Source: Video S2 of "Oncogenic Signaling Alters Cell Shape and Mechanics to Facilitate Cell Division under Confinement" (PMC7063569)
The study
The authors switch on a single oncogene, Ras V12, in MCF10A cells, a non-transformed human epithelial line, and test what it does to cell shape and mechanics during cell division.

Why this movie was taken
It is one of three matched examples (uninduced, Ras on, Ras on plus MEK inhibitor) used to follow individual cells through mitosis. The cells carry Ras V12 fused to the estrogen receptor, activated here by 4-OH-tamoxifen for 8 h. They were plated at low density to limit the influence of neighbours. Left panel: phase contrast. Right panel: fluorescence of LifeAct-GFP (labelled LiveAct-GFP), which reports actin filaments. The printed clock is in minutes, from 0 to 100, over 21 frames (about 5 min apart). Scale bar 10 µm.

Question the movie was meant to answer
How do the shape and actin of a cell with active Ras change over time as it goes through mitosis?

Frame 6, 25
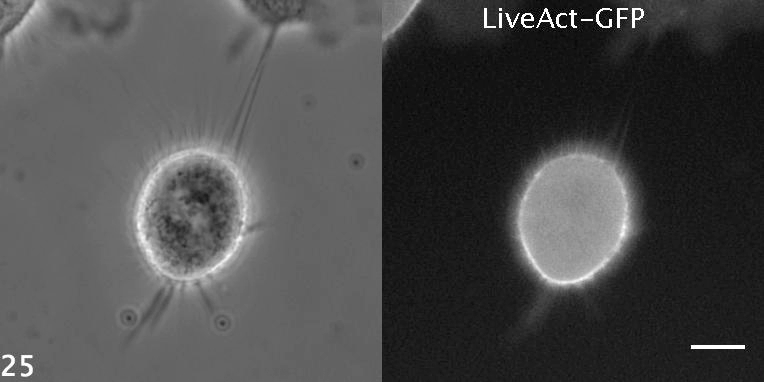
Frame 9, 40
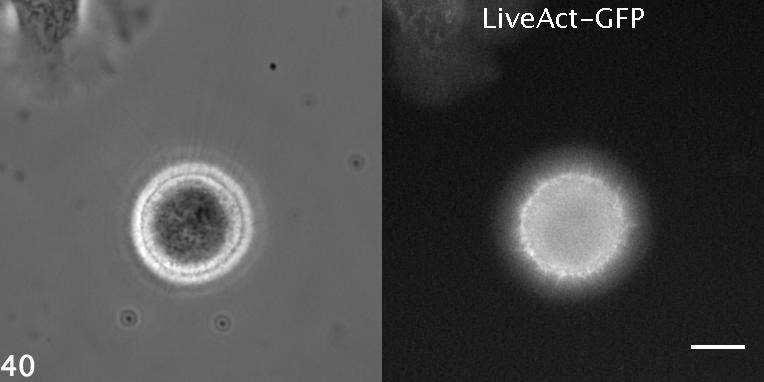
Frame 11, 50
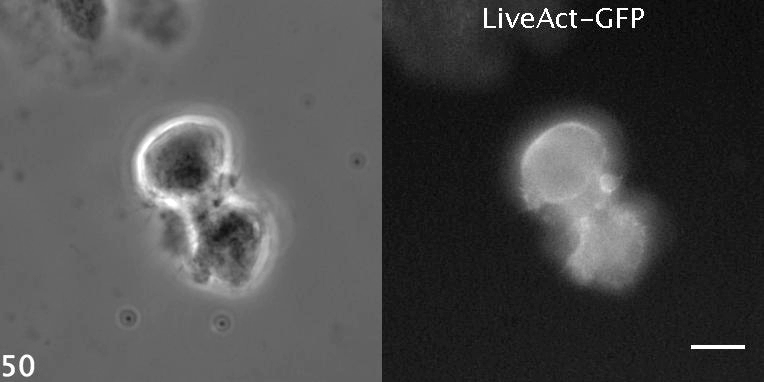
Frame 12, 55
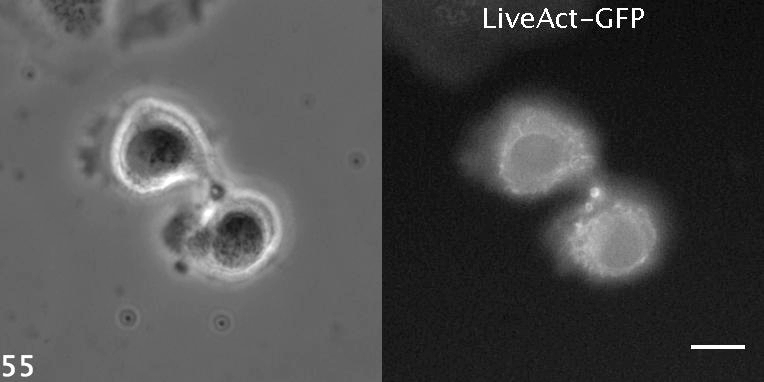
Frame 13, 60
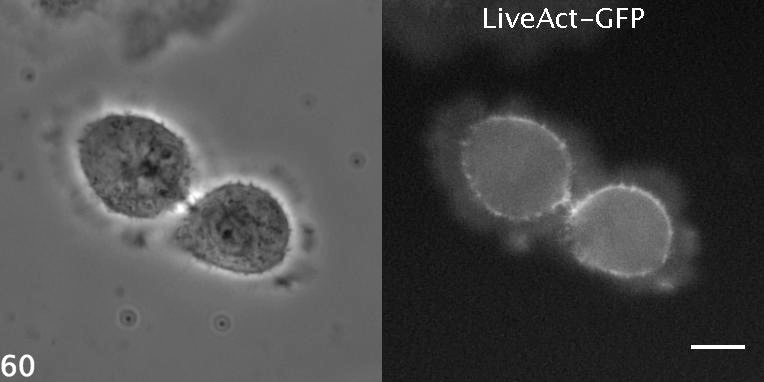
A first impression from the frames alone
The rounded cell may rise off its footholds, divide on a tilt, and swing back down. Seen: from 25 to 45 min the out-of-focus LifeAct glow and the phase halo widen step by step while the fibres thin and disappear. At 50 min one daughter is crisp and the other blurred. By 60 min both are sharp, flatter, and their axis has turned about 25-30 degrees, mostly between 50 and 60 min. The fibres at the free end and the neighbour's lamella stay recognisable to about 35 min, so focus drift alone is a weaker explanation for the early part. Inference: as adhesion is lost the cell's equator rises, the division axis can leave the substrate plane, and the pair settles as it respreads. The notes treat height and rotation separately; linking them gives a testable sequence. Tilted divisions are known when planar adhesive cues weaken, and detachment is relevant to Ras-transformed epithelia.

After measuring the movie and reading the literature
Ras-on cell rounds; daughters briefly look unevenly focused
In one filmed cell with active Ras, the edge goes out of focus as the cell rounds and loses most of its anchoring fibres, the two daughters look unequally sharp for about five to ten minutes, and their axis turns about 30 degrees; height and tilt were not measured here, but the same group later measured tilted Ras divisions in 3D.

The decisive tests, a z-stack, a spindle marker and a focus record, do not exist for this movie, and it holds one Ras-on cell. Height and tilt are therefore inferred throughout.

An adherent cell entering mitosis pulls in its margins and becomes a ball held by thin retraction fibres. The first reader proposed that this cell then rises, divides on a tilt and swings down.

The blur is real but not quite as described. Between 25 and 45 min the LifeAct edge softens from 2.6 to 4.8 µm, mainly because the sharp rim moves inward and fades; the outer glow hardly moves, 14.6 to 15.0 µm, and total signal stays constant. A focal plane near the glass would record this as a spreading cell becomes a sphere. It does not show that the base leaves the glass. The edge measure is also wide in flat cells, so it is not a height gauge. The lower fibre bundle goes between 35 and 40 min, while faint upper fibres remain at 45 min. Since these stay visible as the body blurs, focus drift alone is unlikely at this stage.

At 50 min the upper daughter is crisp and the lower soft (0.72 against 0.29). At 55 min the order is reversed (0.34, 0.52), and at 60 min they match (0.75, 0.77). Unequal height is a fair reading, but the lower daughter also carries lobes that may be blebs, and the reversal does not fit one simple swing. The axis turns from 63 to 29 degrees between 50 and 60 min. Respreading has begun by then, so in-plane pulling explains the turn at least as well. In the one uninduced control the daughters are similar and the axis moves about 4 degrees. The MEK-inhibited cell cannot test tilt because one daughter leaves the view. With one cell per condition, no role of Ras can be drawn from the movies.

The source paper shows this cell in Figure 2A up to the unequal daughters, without comment, and reports metaphase heights in Figure S3B. The same group's 2023 paper measured the rest in the same cells with 3D imaging: severed fibres, spindles tilted by more than 30 degrees, a daughter losing the glass, and later levelling, slow in Ras cells. This pair levels quickly, unlike those slow cases. A HeLa study finds more tilt with stronger adhesion, against the premise.

Verdict: observation partly confirmed, interpretation partly supported, biology already published. What is left is the swap of the sharper daughter in one cell, which these frames cannot settle.

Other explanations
1. Focus drift. FOR: no focus record; specks uninformative; lamella edges look soft at 50-65 min by eye. AGAINST: thin upper fibres resolvable to 45 min while the body blurs; a global shift alone does not sharpen one daughter and blur the other unless they differ in height or shape. About 15% for 25-45 min; a contribution after 45 min is not excluded.
2. Ordinary rounding, base still attached. FOR: a sphere raises its own equator; area falls 440 to 382 µm². AGAINST: nothing decisive. Accepted for the early part.
3. Lower daughter soft at 50 min because of blebs or irregular shape. FOR: lobes on and beside it; similar phase texture. AGAINST: smooth fall-off over most of its outer arc. About 40%.
4. In-plane turn by unequal respreading or crawling. FOR: lamellae by 55 min, most of the turn (50 to 29 degrees) between 55 and 60 min. AGAINST: nothing excludes it. About 55%; can coexist with tilt.
5. Short separation at 50 min as proof of tilt: rejected; 15.1 µm is about the contact distance of daughters about 8 µm in radius, and anaphase stage is not matched between movies.

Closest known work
PMC7614879 (opened; 2023, same group, same ER-HRasV12 MCF10A system including the LifeAct-GFP line) is nearest. SAME: fewer and severed retraction fibres with Ras; X-Z confocal spindles tilted >30 degrees, oblique midbodies, unstable position, one daughter losing the glass; correction after exit, slow in Ras; larger orientation change and faster respreading; dependence on MEK and contractility; shake-off raises misorientation in controls. DIFFERS: population z data; its Ras cells correct tilt slowly, whereas this pair levels in about 10 min with footprint ratio 1.11-1.17 at 55-60 min, below their asymmetry cut of 2. LEFT AS NEW: only the swap of the sharper daughter, in one cell.
PMC4949487 (opened): HeLa; stronger adhesion gives MORE tilt (9.7 versus 5.5 degrees), opposite to the premise.
PMC4323648, PMC6702736, PMC10165398 (search openings only): integrin-linked spindle alignment; Ras and abscission in detached cells; rounding on detachment.
PMC7063569: source, above.

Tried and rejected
Ring specks as focus gauge: fixed, uninformative. Neighbour-edge sharpness: neighbours enter and leave the strip. Blurred-sphere height model: residuals 10-24 grey levels, radius stuck at its limit, not used. Rim ratio in a check returned NaN; only fall-off width is used. Control axis at 60-65 min caught the frame edge, and the MEKi axis gave no result. First control and MEKi axis script crashed. Footprints at 65-70 min touch the frame edge (1.23, 1.40), so later asymmetry is not measured. An earlier run without moved centres gave similar daughter values, upper/lower: 0.72/0.27, 0.35/0.55, 0.73/0.88.

